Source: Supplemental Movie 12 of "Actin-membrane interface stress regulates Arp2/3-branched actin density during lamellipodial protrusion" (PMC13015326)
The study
The authors use mouse fibroblasts with endogenously tagged Arp2/3 complex, which nucleates branched actin, and film how cell-matrix adhesion and physical conditions affect branched actin at the cell edge.

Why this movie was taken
It is the osmotic-pressure experiment. Fibroblasts unable to make their own fibronectin are plated on glass coated with poly-L-lysine, which holds cells by electrostatic attraction rather than through integrins. Sorbitol (0.25 M) is added at t = 10:00, making the medium hyperosmotic. The cells express endogenously labelled Arpc2-mScarlet (an Arp2/3 subunit) and GFP-Paxillin (an adhesion protein), merged in one panel. The colours are not stated; magenta is probably Arpc2 and green probably Paxillin. Live confocal imaging; the printed clock, read as min:s, runs from 00:00 to 84:45. Scale bar 10 µm. The movie was identified from file order and the two-colour merge.

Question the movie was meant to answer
Do cell spread area and the distribution of Arp2/3 at the cell edge change after hyperosmotic sorbitol is added, and if so how and when?

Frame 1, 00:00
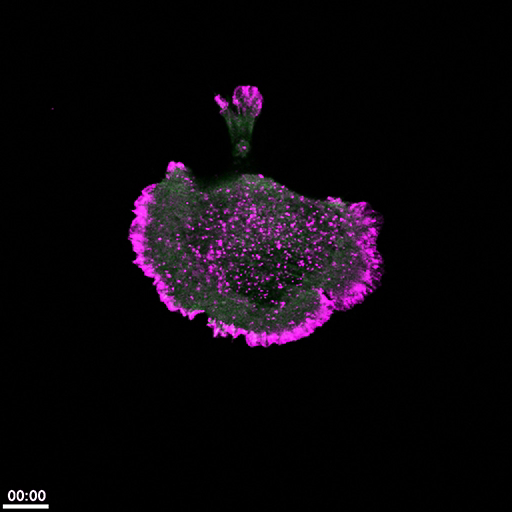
This fibroblast is pushing out lamellipodia around much of its perimeter, before any osmotic challenge. In such cells, Arp2/3 complex, activated at the membrane by WAVE downstream of Rac, branches new actin filaments off existing ones. Their growing ends push the membrane outward against its tension, while the network flows rearward and is disassembled. Integrin adhesions containing paxillin normally anchor that network and signal back to Rac. Here the cell makes no fibronectin and sits on poly-L-lysine, so charge probably provides most of its attachment.

Assuming the stronger signal is Arpc2, Arp2/3 fills a band a few micrometres deep along both flanks and the front, broken by small notches. The concave rear margin largely lacks it, so branching is already polarised. Beyond that margin, a stalk ends in small Arp2/3-rich lobes, probably a process still joined to the cell outside the focal plane. Paxillin is mostly diffuse, with no obvious array of large focal adhesions, so the broad lamellipodia do not seem to need them. The many Arpc2 puncta under the body may be endocytic or vesicle-associated actin.

Sorbitol will draw water out, reducing volume and probably hydrostatic pressure and membrane tension. The test is whether spreading and edge Arp2/3 change as a result.

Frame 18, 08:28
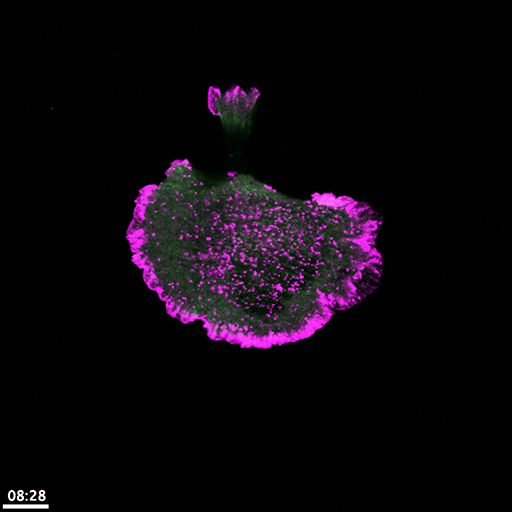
Before sorbitol, the fibroblast holds a nearly steady spread state while its branched-actin edge keeps remodelling. Projected area changes by only about 3% over 8.5 minutes. Most of the flanks shift by less than about a micrometre, although the rear margin beside the stalk draws in 1.5-2 µm. The Arp2/3 band persists along the flanks and front. Polymerisation is therefore probably balanced by rearward flow, retraction and membrane tension, although flow cannot be measured from frames this far apart.

The balance varies locally. Lamellipodium fills the deep cleft between the front and the flank opposite the left one by 05:39, and the smaller notch on the left side of the front is shallower by 08:28. Arp2/3 also builds up at the right rear corner, where a new patch thickens, while the neighbouring flank becomes uneven, with bright folds and fainter lobes that are probably ruffles. The distal lobes on the stalk reshape too.

Paxillin still forms no obvious large adhesions. This baseline matters: edge reshaping without much net area change is normal here, so a sorbitol effect must exceed it.

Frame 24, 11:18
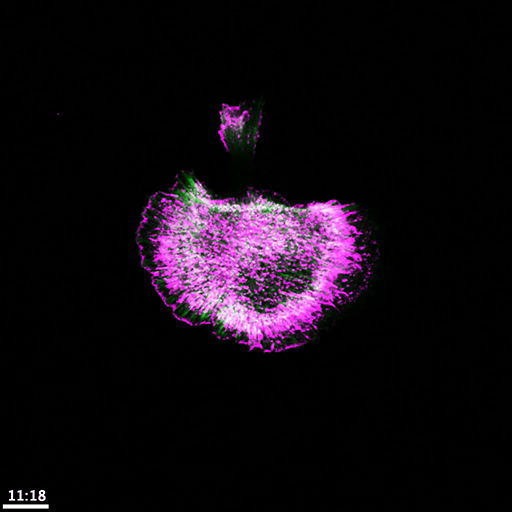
Within 78 seconds of sorbitol addition, the fibroblast's lamellipodial organisation has collapsed: the deep, continuous Arp2/3 band is gone, leaving a thin, interrupted rim separated by a depleted zone from dense radial Arpc2 streaks further in. Water efflux has probably shrunk the cell and crumpled its cortex and membrane, while the branched network contracted inward or disassembled. Lower membrane tension alone would not predict this: in neutrophils it spreads actin assembly around the cell [PMC4900667]. The onset is unresolved because no images fall between 08:28 and 11:18.

The visible footprint shrinks only about 12%, less than this reorganisation suggests. Allowing for drift of the field, the left flank and front withdraw about 1 µm. Arpc2 pulls in 3-4 µm on the right flank, but a faint paxillin-containing sheet remains within about 2 µm of the old edge. The left part of the rear pulls in 3.5-4.5 µm. Charge-based attachment may hold the periphery while the body retracts.

Mean Arpc2 and paxillin both nearly double and overlap across the body, favouring protein crowding, folding or a change in focus over new Arp2/3 assembly alone. Paxillin streaks at the left rear corner and front-left margin could be adhesions or stretched cytoplasm.

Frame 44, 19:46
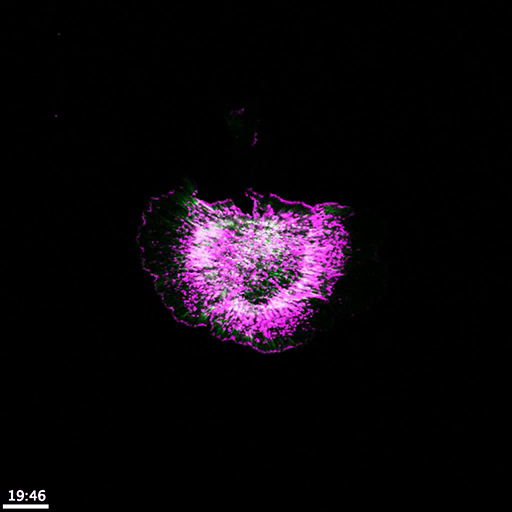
The fibroblast's footprint and its dense interior come apart: the outer edge stays nearly pinned while the Arpc2- and paxillin-rich body draws inward. The body's area falls by about a quarter, but the full footprint, faint sheet included, falls only about 8%. The left and front margins barely move, yet the left side of the body recedes roughly 5–6 µm and the rear also pulls back, exposing a thin Arp2/3 line there. The deep band does not recover. Arp2/3 persists mainly as a fine rim, now more continuous along the front, so some branching probably continues without making a broad network.

The retreat is fast at first and then dies away: nearly two-thirds of the body's shrinkage is over by 14:07, and almost all of it by 16:57. Continued contraction of the cortex, a falling cell height or slow actin disassembly could all produce this tail after the first water loss; charge attachment probably retains the thin sheet. On the right, edge Arpc2 fades, but the faint sheet still reaches about as far out as at 11:18.

The stalk lobes lose nearly all signal, through disassembly, retraction or a focus change. Paxillin streaks at the left rear corner dim, arguing against a strengthening adhesion.

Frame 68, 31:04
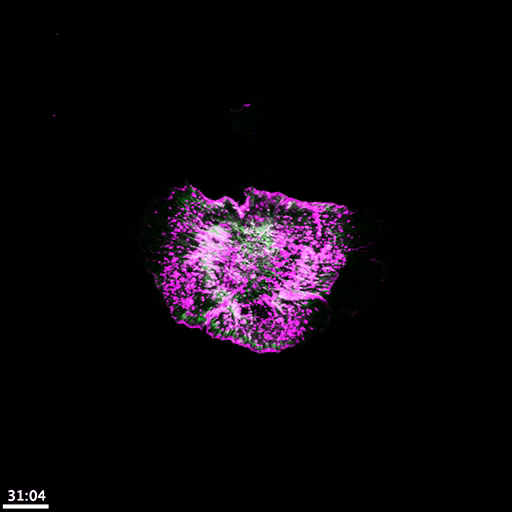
The fibroblast has begun to reoccupy its collapsed periphery without rebuilding a broad lamellipodium. The inward retreat stops by 22:36 and reverses by 25:25: Arpc2-rich material moves about 3 µm back out into the lower part of the depleted left zone, mostly by 28:15, and also refills much of the front and rear, while the dense interior loosens into coarser puncta. Regulatory volume recovery through ion uptake could produce this. In glioma cells, volume recovery begins about 10-12 minutes after a milder hyperosmotic step [PMC3936893], and the reversal here comes 12-15 minutes after sorbitol. Cortical relaxation or a change in cell height could look the same. Ongoing contraction alone no longer fits.

Arp2/3 strengthens at the rear and front edges into a thicker, more continuous rim, consistent with renewed local branching, and the rear notch narrows. But the upper left rim fades, so recovery is uneven, and the outer footprint, smallest at 22:36-25:25, gains little. Weak Arpc2 lines beyond the right body support a thin sheet or retained membrane strands there.

Paxillin forms short radial streaks behind the front rim. These could be small adhesions or cytoplasm between folds, and do not establish integrin anchorage.

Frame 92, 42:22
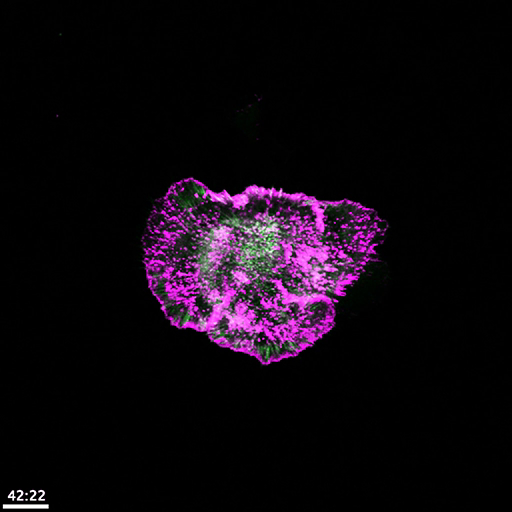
The fibroblast is now respreading under sustained hyperosmotic load, with Arp2/3 returning to its periphery as a thin rim rather than the original deep band. Allowing for drift, Arpc2-rich material advances about 5-7 µm at the right rear corner and 4-5 µm on the upper left. Much of that gain refills the faint sheet left behind earlier, so it supports a retained periphery. The front tip, by contrast, pushes about 2 µm past its previous rim, indicating real protrusion. Visible area rises by about a quarter, close to its pre-sorbitol value.

Recovery is gradual and uneven. The right begins filling by 33:54, the left rim becomes nearly continuous by 42:22, and a rounded lobe forms at the right of the front. The lower right flank still lags. Meanwhile the dense interior thins, fitting volume recovery or cortical relaxation plus renewed branching, although volume is not measured.

Paxillin streaks persist and sharpen behind the front rim and at the left rear corner. This makes small adhesions more plausible, perhaps on serum-derived or non-fibronectin matrix, but folds remain possible.

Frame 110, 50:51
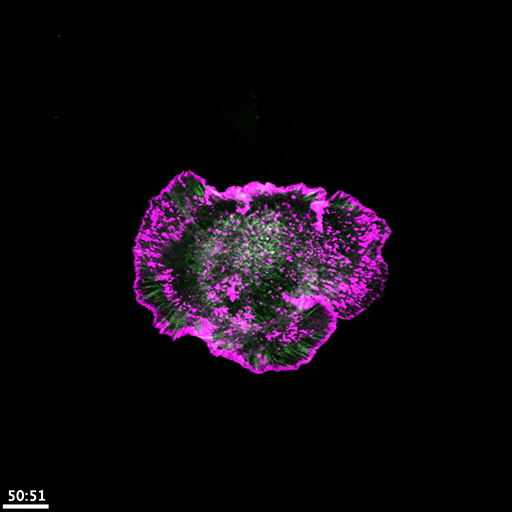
The fibroblast moves from refilling its collapsed periphery to protruding around most of its perimeter, although sorbitol is presumably still present. After allowing for drift, the left flank and front extend about 2-3 µm and the left rear lobe 1-2 µm, slow but cumulative growth. The lower right flank differs: Arpc2-rich material advances about 6 µm, roughly half by 48:01 and half after, but stops near the faint margin already there. This supports refilling of a retained sheet. The footprint passes its pre-sorbitol area by 48:01 and is about 12% larger at 50:51.

Arp2/3 now forms a thicker rim along the left and front, and a band 2-3 µm deep at the rear, which largely lacked one before sorbitol. Recovery is therefore rebuilding branching in a new pattern. Meanwhile interior clumps thin and the radial fold on the left largely disperses, consistent with relaxation and flattening; Arp2/3 may be redistributing outward.

Paxillin streaks multiply and lengthen behind the left and front rims while coarse Arpc2 puncta still fill much of the left, and they often have no matching Arpc2. That favours adhesions over folds, so integrin engagement may now assist respreading, though its ligand is unknown.

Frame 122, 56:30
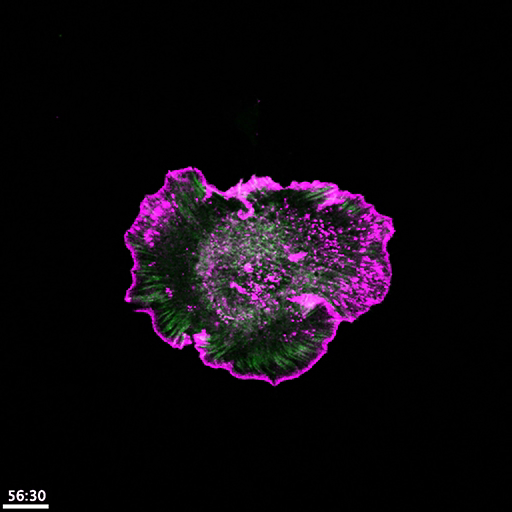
The fibroblast is shifting from simple respreading to adhesion-backed spreading along the left and front. Paxillin streaks there lengthen into dense radial arrays behind the edge, with little matching Arpc2, which strengthens the case for integrin adhesions on an unknown ligand. Corrected for drift, the front tip and parts of the left flank advance about 2-2.5 µm. The mid-left edge barely moves, leaving concave arcs between points, perhaps where tension pulls between anchored sites.

Arp2/3 contracts to a sharper, thinner rim in these sectors, so the edge still gains area without a deep branched network. Arpc2 puncta clear from much of the left by 53:40 and from the front by 56:30, but remain abundant on the right, where paxillin streaks are sparse and the edge gains under 1 µm. Adhesion and network clearance may be linked, or flattening may simply reduce overlying actin in focus.

At the rear, the cleft beside the right lobe fills in, while the broad front-left indentation narrows as the lobes beside it grow.

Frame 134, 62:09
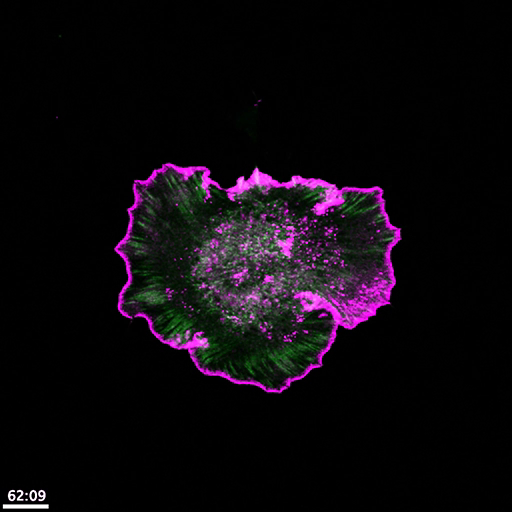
The fibroblast extends adhesion-backed spreading to sectors that had lagged, still with sorbitol presumably present. At the left rear, the outer Arpc2 patch disperses by 59:19, leaving a thin Arp2/3 rim and radial paxillin streaks as the edge advances about 3-4 µm. At the right rear, paxillin streaks are already clear beside the rear cleft at 56:30, while coarse Arpc2 still lines the edge. They lengthen toward the corner by 59:19 and by 62:09 fan out behind a squared corner, now cleared of puncta, that has gained up to about 4 µm. The lower right flank keeps dense puncta but advances 1-2 µm.

Dispersal of the coarse network and adhesion growth therefore keep occurring together, but neither consistently comes first; flattening could drive both. The pattern also suggests that a narrow Arp2/3 rim suffices for protrusion once adhesions resist rearward flow.

Spreading lobes meet at the front-left cleft, leaving Arpc2-rich folds inside the joined margin. The middle of the rear stays Arpc2-rich and ruffled and gains little, probably because its actin folds back rather than gaining traction. Elsewhere, points and concave arcs suggest tension between anchored sites.

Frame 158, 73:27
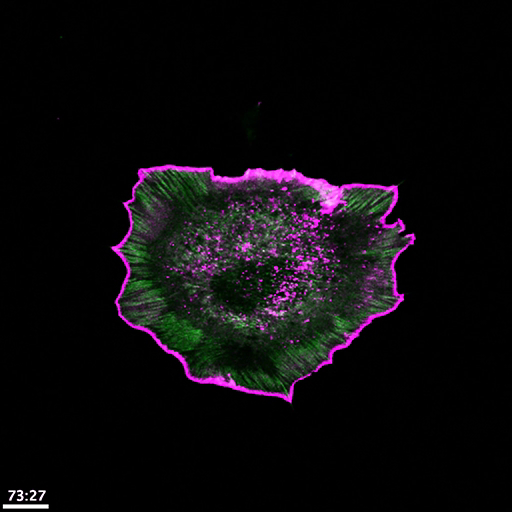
The fibroblast finishes joining its lobes into one nearly continuous adhesion-backed margin, then comes under visible edge tension. The deep cleft between the front and lower right flank closes between 64:58 and 67:48, and its Arpc2-rich fold disperses. The front-left fold follows by 70:37, as that indentation fills by roughly 3 µm. On the lower right flank, dense Arpc2 puncta thin slightly ahead of the main growth of paxillin streaks, though the two overlap within about one imaging interval.

A paxillin-poor oval, probably the nucleus, becomes distinct in the interior by 64:58. A fainter dim zone lay toward the front of the body before sorbitol, so the nucleus is probably coming back into view rather than newly exposed. This fits flattening toward the substrate, although a focus shift could also reveal it.

The front tip and right corners sharpen, extending about 2-3 µm, while the edge between the right-hand points bows inward. By 73:27 the notch there is nearly 6 µm deep, mainly because the points beside it advance; its base gives way little, leaving small remnants. Contractility pulling between anchored sites, with local detachment, is probable. Arp2/3 stays a thin rim elsewhere, but the middle rear keeps its thick band and gains little, though its edge smooths.

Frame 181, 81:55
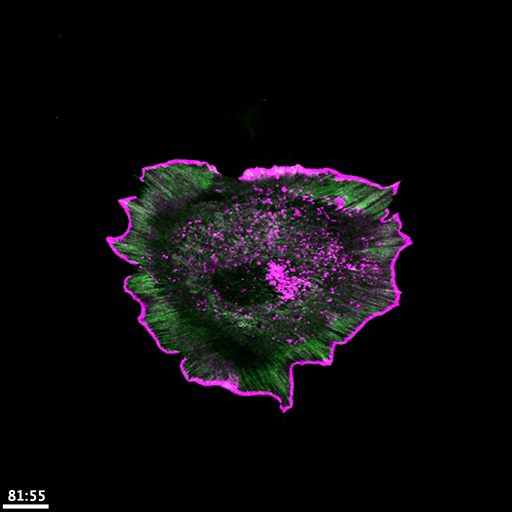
The fibroblast stops gaining area and moves to an unstable, contractile margin, where anchored points persist while the edge between them gives way. Local losses and gains now cancel, so the footprint holds at about 2,600 µm². By 76:16 the Arp2/3 rim is lost along part of the left flank and between the front tip and lower right flank. Both sites become notches, with the left flank retracting up to about 5 µm and the front-right about 3 µm. By 79:06 Arp2/3 lines much of these new edges, so branching probably restarts after retraction. New rim gaps at the left rear by 81:55 show that failure continues, yet the front tip extends about 2-3 µm.

At the right of the middle rear, the Arpc2-rich fold disperses as paxillin streaks expand and the edge advances about 3 µm, so clearance and adhesion growth again coincide. The left part of that rear band instead breaks.

Interior Arpc2 puncta gather into a compact cluster beside the probable nucleus. In other cells, WASH activates Arp2/3 on endosomes, which dynein can pull along microtubules [PMC8047104], so inward vesicle transport is plausible, though focus may contribute.

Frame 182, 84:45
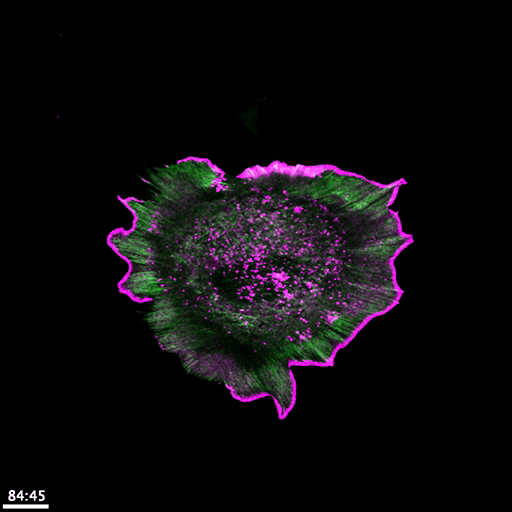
The fibroblast now switches whole sectors between protrusion and retraction. Arp2/3 rim is lost at the left rear corner, along the lower left flank and beside the front tip. These margins withdraw about 1-3 µm and fray into strands, probably retraction fibres, while radial paxillin streaks persist. Adhesions alone therefore do not hold the edge; without branched actin pushing out, contractility probably wins, although contraction could also come first.

Loss is reversible: Arp2/3 relines the mid-left gap, whose edge advances, and the notch by the right rear corner smooths. The front tip extends about 1.5 µm. In the middle rear, Arp2/3 thickens into a ruffled band about 3 µm deep.

The compact Arpc2 cluster breaks up, with puncta now over the probable nucleus, so my inward-transport reading is weakened; vesicle movement or focus could explain both.

By the end, the footprint is about half again as large as before sorbitol, with mostly a thin, unstable Arp2/3 rim, not the original deep band. In the study's long-term movie without sorbitol, a fibroblast on poly-L-lysine also spread, thinned its Arp2/3 rim, then scalloped and retracted, so sorbitol need not be the cause of this late instability.

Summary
Arp2/3 complex branches actin at the fibroblast's edge, and the growing filaments push the membrane out against tension, rearward flow and contractility. Before sorbitol (00:00-08:28), a deep Arp2/3 band lined the flanks and front without obvious large paxillin adhesions, so charge attachment probably supplied most of the anchorage.

By 11:18, 78 seconds after sorbitol, that band had collapsed to a thin, broken rim. The Arpc2-rich interior drew inward, quickly at first and almost completely by 16:57, probably with water loss, while much of the outer sheet stayed pinned. From about 25 minutes the cell refilled that sheet, and by 42:22 it was truly protruding at the front. Paxillin streaks then multiplied behind a narrow Arp2/3 rim, and by 62:09 they backed most of a larger footprint.

From 73:27 growth stopped. The edge bowed inward between anchored points, and by 84:45 several sectors had lost Arp2/3 and retracted while others had regained it. This fits contractility competing with branched-actin pushing.

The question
The movie answers partly. Arp2/3 distribution changes clearly: the deep band at 00:00 and 08:28 is a thin, interrupted rim by 11:18. Onset lies between 08:28 and 11:18. The visible area falls from about 1,710 µm² at 08:28 to 1,500 at 11:18 and 1,200 at 22:36. Including the faint sheet left at the right, the fall is only about 20%. Area is regained by about 45:12-48:01 and levels off near 2,600 µm² from 73:27, about 50% above the start. Arp2/3 returns mainly as a rim 1-2 µm deep, with a 3 µm band at the rear.

The timing strongly suggests that sorbitol caused the collapse. The late spreading cannot be assigned to it: in the study's long-term movie, a fibroblast on poly-L-lysine without sorbitol also doubled its area, thinned its rim, then scalloped and retracted. A vehicle-treated cell in another movie lost area and partly recovered, without this broad thin-rimmed spreading in about an hour. So single cells vary, and replicates are needed.

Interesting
1. Paxillin arrays grew during respreading as coarse Arpc2 puncta cleared. Order varied: streaks came first at the front and right rear corner, while puncta thinned slightly earlier on the lower right flank. The cell may have switched from charge-based to integrin-backed spreading on serum-derived or self-made matrix. I am fairly confident of the arrays, less of the switch. Test with integrin blockade, serum-free medium, untreated time-matched cells and fast TIRF imaging.

2. The footprint stayed largely pinned during collapse, then the cell respread with sorbitol presumably present. Regulatory volume increase may have restored the force balance; in glioma cells it begins about 10-12 minutes after a milder hyperosmotic step [PMC3936893], and reversal here took 12-15 minutes. Cortical relaxation or height change could look similar. Confidence is moderate for pinning, low for mechanism. Test by measuring volume and membrane tension, with and without the NKCC1 inhibitor bumetanide.

3. Late sectors lost their Arp2/3 rim and frayed while paxillin streaks persisted. Adhesions alone may not hold the edge against contractility. Confidence is good for the association, low for which comes first. Test with faster imaging, CK-666 (Arp2/3 inhibition) and Y-27632 (ROCK inhibition).

